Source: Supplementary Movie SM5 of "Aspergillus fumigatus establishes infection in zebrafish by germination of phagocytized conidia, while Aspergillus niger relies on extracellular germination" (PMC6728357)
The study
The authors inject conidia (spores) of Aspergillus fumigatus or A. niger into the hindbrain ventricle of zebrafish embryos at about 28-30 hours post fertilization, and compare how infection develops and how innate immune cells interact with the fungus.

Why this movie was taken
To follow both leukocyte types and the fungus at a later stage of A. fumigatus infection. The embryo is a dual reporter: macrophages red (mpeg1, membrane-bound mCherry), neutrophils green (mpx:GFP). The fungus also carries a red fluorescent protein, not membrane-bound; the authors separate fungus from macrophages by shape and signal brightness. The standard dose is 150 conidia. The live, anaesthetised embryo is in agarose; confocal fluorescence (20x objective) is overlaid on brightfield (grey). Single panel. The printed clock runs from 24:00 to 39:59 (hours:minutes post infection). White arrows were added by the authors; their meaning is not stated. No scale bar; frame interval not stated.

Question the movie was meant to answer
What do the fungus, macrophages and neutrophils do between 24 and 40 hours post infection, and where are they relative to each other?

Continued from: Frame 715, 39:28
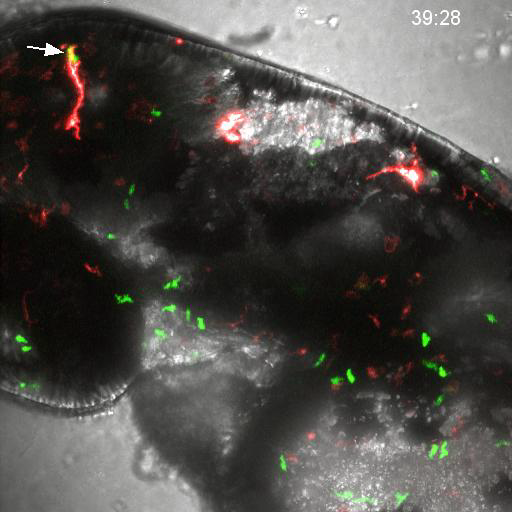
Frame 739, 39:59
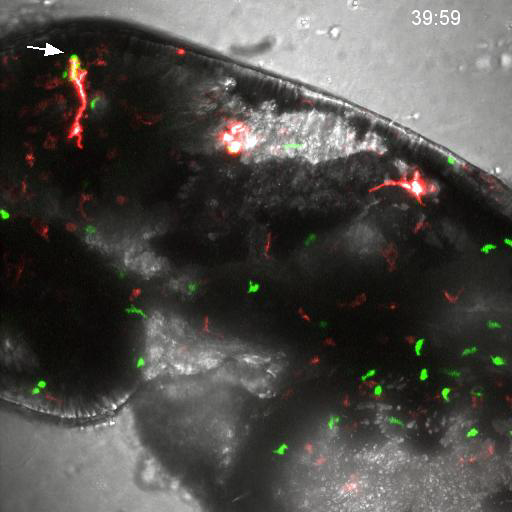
Neutrophils now visit all three fungal sites, but only the hypha is held, and it is no longer lengthening. The mpx:GFP signal has stayed at its tip in every frame since 38:20, so contact has lasted about 100 minutes, probably by one cell. By 39:59 that signal extends farther down the shaft, and a second neutrophil lies just behind the filament. The attacker may be spreading or gaining a partner. Filament length shows no net gain over the whole contact, despite the head shifting ventrally, so growth has stalled in this view; the neutrophil is a likely cause but not a proven one, and the fungus remains bright and unbroken.

Elsewhere contacts are brief: a neutrophil overlaps the merged mass dorsally at 39:49 to 39:51, with a small overlap ventrally at 39:59, and another overlaps the posterior cluster's body at 39:54 but is gone five minutes later. That cluster's long filament persists, but its short processes change within minutes, so some are probably macrophage membrane rather than additional hyphae.

Most neutrophils remain over tissue bordering the yolk, regrouping there. At 40 hours the fungus persists, partly germinated, without a neutrophil swarm.

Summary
The embryo relies on innate immunity: macrophages can contain spores, while neutrophils usually attack hyphae too long to swallow. At 24:00 the fungus forms three compact arrowed foci without resolved filaments; a fourth, unarrowed bright body appears at the posterior edge from about 24:38. The foci travel much farther than the surrounding brain, so macrophages are probably carrying them. The anterior focus becomes lobed by 28:38 and has grown a hypha by 30:40, which lengthens steadily to about 36:50, roughly doubles its rate until 38:18, and branches on the way. A second probable hypha shows at the posterior edge from about 31:00. The middle and hindbrain foci converge and form one mass between about 38:36 and 38:54. Neutrophils in the brain double in number by 26:40, then fall from about 29:00 to 33:00 as the hypha emerges. They touch the fungus for minutes at a time until 38:20, when mpx:GFP settles on the first hypha's tip and stays to 39:59. The tip stops advancing as this contact begins. The fungus is still bright and unbroken, so it persists, partly germinated.

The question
The movie answers this partly. Position and form are fairly clear: the fungus stays in discrete sites in the brain and dorsal head, the anterior cluster germinates (28:38 to 34:34), and its hypha elongates (36:49) and then stalls (38:54 to 39:59). Before 38:17, neutrophils overlap the anterior fungus in only about one frame in seven; afterwards in every frame, with no swarm. The middle focus also draws repeated visits, with cells circling it (35:42, 36:49). Macrophages lie around the foci and throughout the head, changing shape. What they do to the fungus is poorly resolved, because both fluoresce in the same channel and the view cannot show whether overlapping cells touch or spores are inside. Fungal killing cannot be judged, and this is one embryo, re-aimed during recording.

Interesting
First, clusters in one head differ in fate: two make hyphae by about 31:00 while two stay compact for hours. Local macrophage containment may set germination timing. In the study's Pu.1 morphant movie, where phagocytes are depleted, *A. fumigatus* fills the hindbrain with hyphae by 18 to 20 hours, and in other work macrophages inhibit germination [PMC6091969]. I am confident of the difference, not the local cause. Mark macrophages in a separate colour and score germination per cluster.

Second, the foci move independently, and the middle and hindbrain ones meet. Nearby brain landmarks shift only slightly, so macrophages probably carry and pool spores. I am confident of the movement, moderately of the carrier. Track foci in 3D against labelled brain nuclei, with and without macrophages or with their motility inhibited.

Third, the only sustained neutrophil contact is at a growing tip, and growth stops as it begins, with a side branch budding minutes earlier, after a neutrophil swept over the tip. In vitro, neutrophils stall *A. fumigatus* tips and provoke nearby branching [PMC5261818]. I am confident of the stall, less of the cause: the untouched germ tube stops too, the tip lies near the dorsal brain surface, and this is one event. Ablate the attached neutrophil and see whether growth resumes, with a fungal viability reporter.

